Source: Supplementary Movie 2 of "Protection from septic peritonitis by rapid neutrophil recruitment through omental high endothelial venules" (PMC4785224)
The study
The authors image the greater omentum, a fatty intra-abdominal tissue containing immune cell clusters called milky spots, in living anaesthetised mice, and study neutrophil behaviour in its vessels during peritoneal inflammation. Milky spots contain a specialised type of postcapillary venule, the high endothelial venule (HEV).

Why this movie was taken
It is part of the basic description of the inflamed omental microcirculation. A LysM-eGFP mouse (neutrophils bright green; macrophages can be dimly green) had the omentum exteriorised and treated topically with TNFα for 20 min. Red is MECA-79 antibody against PNAd, marking HEVs; blue is a blood tracer; red and blue overlap appears magenta. Single panel, 27 frames; the printed clock runs from 00:00 to 06:30, presumably min:s, so about 15 s per frame. Scale bar 40 µm. File order and caption indicate Movie 2, but the next movie is a similar HEV recording, so a mix-up cannot be fully excluded.

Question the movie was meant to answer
Where are neutrophils relative to HEVs in a TNFα-treated milky spot, and how do they behave over several minutes?

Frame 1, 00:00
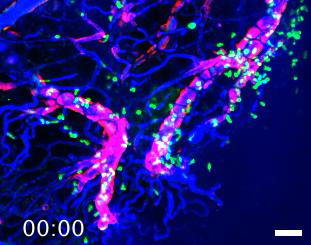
A milky spot's blood supply is being filmed: thin, branching capillaries feed wide postcapillary venules whose endothelium carries PNAd, marking them as HEVs. In lymph nodes, PNAd sugars bind L-selectin on passing lymphocytes, slowing them so that integrins can arrest them and they can cross the wall. Neutrophils also carry L-selectin, and TNFα is known to make venular endothelium more adhesive through selectins and ICAM-1, so the HEV could serve as their inflammatory entry point too. The movie asks whether neutrophils gather there, and whether they roll, stick, crawl or leave.

After 20 min of TNFα, neutrophils are already numerous and unevenly placed. Many LysM-eGFP-bright cells lie along the PNAd-positive trunks, notably at a venular junction near the tissue edge and at the trunk ends where capillaries converge, while much of the capillary network holds few. Some bright cells lie beside the HEVs with no obvious tracer around them, densest near that edge. They are probably extravascular, though they may have left the blood earlier or come from the peritoneal side. In this flattened view, cells over a venule could be inside it, in its wall or above it. A still cannot separate rolling from firm adhesion; the coming frames can.

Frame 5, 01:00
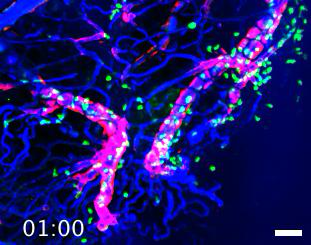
Neutrophils outside the PNAd-positive trunks are actively migrating. The vessel network stays put while bright cells shift and change shape, so tissue drift doesn't explain it. Beneath the curved HEV, one cell advances about 10 µm in 45 s toward a capillary branch already holding neutrophils, while a neighbour stays nearly still and another disappears, perhaps out of depth. Near the tributaries of the same HEV, two cells move outward, away from the trunk, by roughly 10–17 µm. These speeds suit amoeboid crawling, known to be driven by actin at the leading edge. Directions differ, so no shared chemoattractant target is evident.

At the outer bend of the curved HEV, one neutrophil seems to straddle the wall: part of the signal overlaps PNAd while a thin tip reaches about 5 µm into the tissue from 00:00, then shortens by 01:00. It may be caught midway through its exit, though in this flattened view it could also be a cell touching the wall from above or outside. Neighbours inside that bend hold position, which fits firm adhesion, probably through β2 integrins binding ICAM-1. Elsewhere along the trunks the pattern changes between frames, from crawling or replacement by new arrivals. At 15 s spacing, a rolling cell could pass unseen.

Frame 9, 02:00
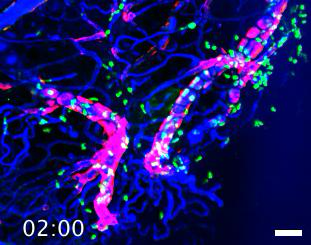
The neutrophil that straddled the outer bend of the curved HEV now comes free, the clearest exit-like event so far. At 01:15 its outer part still joins the signal on the wall; by 01:30 a whole cell lies just outside, with a dark gap between it and the PNAd. It then crawls off and by 02:00 is about 15 µm from the wall, beside a capillary. Attachment first and separation after is what the last step of emigration should look like, but the flattened view can't exclude a cell that only touched the wall from outside. Others within the bend stay in place, consistent with firm adhesion.

Neutrophils in the tissue between the two HEVs keep crawling, each on its own course. Two travel about 20 µm in the minute. One of these begins overlapping a capillary and moves clear of it, which could be an exit or a pass above it. A third goes about 15 µm roughly the opposite way, toward the curved HEV. Neighbours moving in opposite directions argue against one strong shared gradient. Topical TNFα, spread across the tissue, may activate cells without giving them a direction, though local cues remain possible.

Within the straighter HEV, the neutrophil pattern rearranges every 15 s, so rolling, fast crawling and replacement cannot be told apart. The clusters at the junction near the tissue edge persist.

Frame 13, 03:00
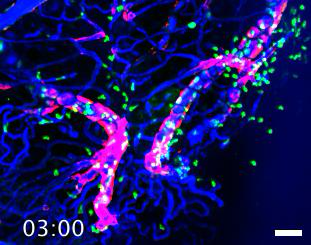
Neutrophils are now appearing beyond the edge of the perfused tissue: about four separate cells lay there at 02:00 and seven by 03:00. One gets there too fast to have crawled. It shifts about 17 and then 27 µm in successive 15 s intervals, then nearly stops by 03:00. A crawling neighbour here covers about 20 µm in a whole minute, so this cell probably came loose, was carried by fluid over the surface and settled again. The dense group at the nearby venular junction thins only modestly and its cells stay as closely spaced, so it can feed the edge without dispersing.

At the curved HEV, one neutrophil begins flattened along the outer wall, then rounds up, extends and moves about 14 µm, mostly along the wall, ending roughly 10 µm clear of it. Its passage through the wall was not seen. Another crawls about 15 µm toward that HEV, so traffic still has no common direction.

Neutrophils in capillaries show two behaviours. One stretched cell appears in a branch between the HEVs at 02:15 only, suggesting transit with the blood; another creeps along a branch near the curved HEV's upper end, probably crawling inside the lumen. Within the trunks, arrest and turnover continue.

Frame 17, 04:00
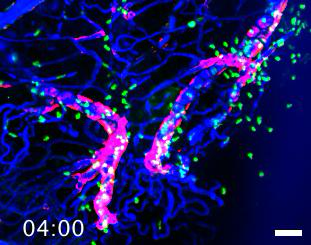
The curved HEV gives a second good candidate for a neutrophil exiting through a PNAd-positive wall. On the inner side of the bend, a cell first overlaps the PNAd signal, then lies just outside it by 03:15, lingers until 03:45, and ends roughly 10 µm from where it began. A brief hold would suit passage through the outer sheath. In lymph-node HEVs that sheath is made of fibroblastic reticular cells, and lymphocytes crawl beneath it before leaving (PMC9715433); whether neutrophils pause there in a milky spot can't be read from this view. It could also have crawled from above or below the venule.

Movement is not all outward. A neighbour thins, elongates and appears to crawl back to the HEV's side branch, while another cell advances about 17 µm into the tissue from the upper end. Near the smaller PNAd-positive vessel, a cell overlaps a capillary and then comes clear of it.

Beyond the tissue edge, a cell leaves a small group at 03:30 and shifts about 26 and then 32 µm in successive 15 s intervals. That is far faster than crawling, so it has probably detached and is drifting in the bathing fluid.

One stretched neutrophil in a capillary near the curved HEV's upper end holds still, suggesting lodging or adhesion rather than transit. Neutrophils remain concentrated within both HEVs despite local rearrangement.

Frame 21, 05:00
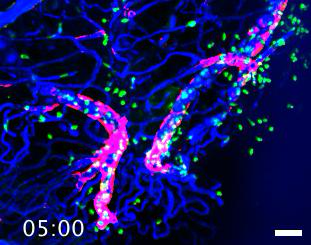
Neutrophils that have reached the perivascular tissue keep dispersing. The exit candidate I noted earlier, followed without a break, moves about 18 µm further from the inner wall of the curved HEV in fairly even steps, without the earlier pause. That suits free amoeboid crawling once clear of the vessel but says nothing new about how it got out. Near the small PNAd-positive vessel, another cell crawls the opposite way, toward the vessel, until it touches a neighbour, and the two stay together. Cell-to-cell signals such as LTB4 can attract neutrophils, but one encounter can't show that.

The stretched cell in the capillary above the curved HEV stays in place, which strengthens the case for lodging or adhesion.

Beyond the tissue edge, the cell that came loose in the previous minute is carried a further 37 and 26 µm in two 15 s intervals and is gone by 04:45. Its speed, roughly 100–150 µm per minute, is several times that of any crawling cell here, so drift in the bathing fluid is the likelier reading. The separate cells left behind at the edge stay or creep slowly.

Both HEVs remain neutrophil-rich, while fewer cells are visible at the curved HEV's upper end. They may have entered the trunk, left with flow or gone out of depth. The PNAd label there has also been fading since the start, so it is becoming a poorer guide to where the HEV wall lies.

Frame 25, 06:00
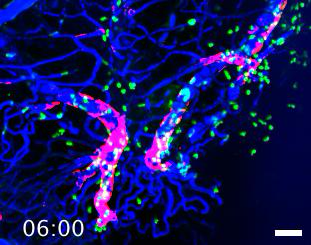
Extravascular neutrophils remain highly motile, and a second pair now meets. Inside the bend of the curved HEV, the earlier exit candidate passes the edge of a tracer-filled pocket and crawls on by about 20 µm, while another turns toward it over a shorter path of about 10 µm; by 06:00 they touch. It is now some 40 µm along from where it overlapped the venule wall. The earlier pair near the small PNAd-positive vessel also stays together. Two contacts make mutual attraction more plausible, but chance meetings in a crowded tissue would look the same.

Farther from the HEV, the neutrophil that set off into the tissue from the curved HEV's upper end around 03:00 covers another 20 µm and comes to overlap a rounded tracer-filled profile. Its path over these three minutes is unusually straight compared with its neighbours, so some cells do persist in one direction. It may be contacting a vessel wall or passing over it; re-entry into blood can't be inferred.

At the curved HEV's upper end, bright cells appear at 05:15 and 05:45 but are absent in the frames between, suggesting brief passage by rolling or flow. The stretched capillary neutrophil nearby still hasn't moved. Both HEVs stay neutrophil-rich, though their occupants keep rearranging.

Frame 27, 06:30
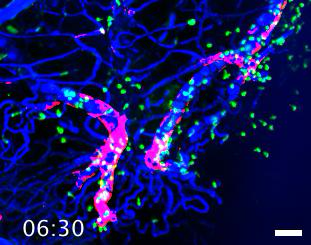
Contacts between extravascular neutrophils now look temporary, which weakens my suggestion of lasting mutual attraction. What is probably the earlier pair near the small PNAd-positive vessel separates: one cell crawls about 10 µm to overlap the vessel's tip, while its partner moves farther off. Between the two HEVs, two touching cells also appear to part. Inside the curved HEV's bend, though, the pair draws into a compact mass as a third neutrophil approaches by about 10 µm, so brief local signalling remains possible. The cell that had reached the rounded tracer-filled profile probably reappears on its far side, which favours passing over or under it.

At the curved HEV's upper end, a neutrophil patch appears by 06:15 and enlarges by 06:30. Its wall looks poor in PNAd now but was strongly labelled at the start, so this is still HEV; faded label, not a different kind of wall, explains the mismatch. New arrivals slowing or sticking there would fit.

The capillary neutrophil nearby stays lodged. Another stretched cell, in a thin capillary below the small PNAd-positive vessel and in place since about 01:15, is gone by 06:15 although its capillary is still visible, so such lodging can end.

The movie ends with neutrophils still concentrated along the HEVs and others migrating outside. That fits HEVs as exit sites, with two suggestive exits at the curved HEV, but no crossing was resolved in depth and PNAd's role isn't tested.

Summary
In the inflamed milky spot, capillaries feed PNAd-bearing HEVs, where neutrophils collect. TNFα is known to promote capture through selectins and arrest through integrins, but these molecules were not visualised here. Neutrophils already lined both large HEVs and surrounded the venular junction near the tissue edge at 00:00, so recruitment began before filming. PNAd-positive vessels cover about 14% of the field yet hold roughly half of the bright neutrophil signal, at the start and at 06:30, although many occupants change position. A few cells inside the curved HEV's outer bend held still, which suggests firm adhesion.

Outside the trunks, neutrophils crawled at around 10 µm per minute, with the fastest covering about 20 µm net in a minute, in differing directions. Two cells gave exit-like sequences at the curved HEV. One straddled the outer bend from 00:00, separated at 01:30 and was about 15 µm away by 02:00. Another overlapped the inner wall at 03:00, lay outside by 03:15 and had moved some 40 µm by 06:00. Separate cells beyond the tissue edge rose from about 3 to 11, and two moved much faster than crawling (02:15–02:45 and 03:30–04:30), as if carried by fluid. Pairs of extravascular cells met and parted, without an evident common target.

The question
The movie answers the question partly. Location is clear: neutrophils concentrate in, on or beside PNAd-positive venules and their junctions, several times more densely than in other perfused vessels. A separate population occupies the tissue between and beyond the HEVs. Behaviour is mixed: some cells adhere, intravascular patterns turn over, some lodge in capillaries, and extravascular cells crawl. The two exit candidates fit HEVs as exit sites, but the flattened view cannot separate crossing from passing above or below. Other work found that about 80% of neutrophil accumulation in the peritoneal cavity within 3 h of IL-1β came through HEV-like venules of omental milky spots (PMC11196655). Intervals of 15 s leave rolling unresolved. Without an untreated or PNAd-blocked comparison, neither TNFα's effect nor PNAd's role is shown. The label itself, MECA-79, is a function-blocking antibody (PMC1533857), so it might have reduced some binding.

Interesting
First, the PNAd label fades steadily from 00:00, by about half or more where it was moderate and little where it was saturated. Along the straighter HEV the loss matches equally bright areas elsewhere, and it begins while the tissue is still, so bleaching is the likeliest cause there. The curved HEV's upper end fades more than brightness predicts while new capillaries come into view nearby, so a late focus shift probably adds to it. Shedding is less likely. The late neutrophil patch there therefore sits on HEV wall that was labelled at the start. Re-staining and z-stacks with a stable endothelial marker would test this.

Second, a bright cell in a capillary between the HEVs' upper regions occupies the same place from 00:00 to 06:30. It measures about 11 µm, against about 7 µm for typical bright cells, though brightness inflates this. It may be a lodged or adherent neutrophil, or a perivascular macrophage. Persistence is clear, identity uncertain. Ly6G labelling, fast flow imaging and integrin blockade would distinguish these.

Third, the cells beyond the edge may be emigrants reaching the peritoneal surface, some of them detaching into fluid. Two moved 17–37 µm per 15 s the same way along the edge; one settled and one was lost from view. The rise in number is clear, the route is a guess, because the tissue surface is unlabelled and exteriorising the omentum could loosen cells. A mesothelial marker, three-dimensional tracking and counts in the bathing fluid would test it.

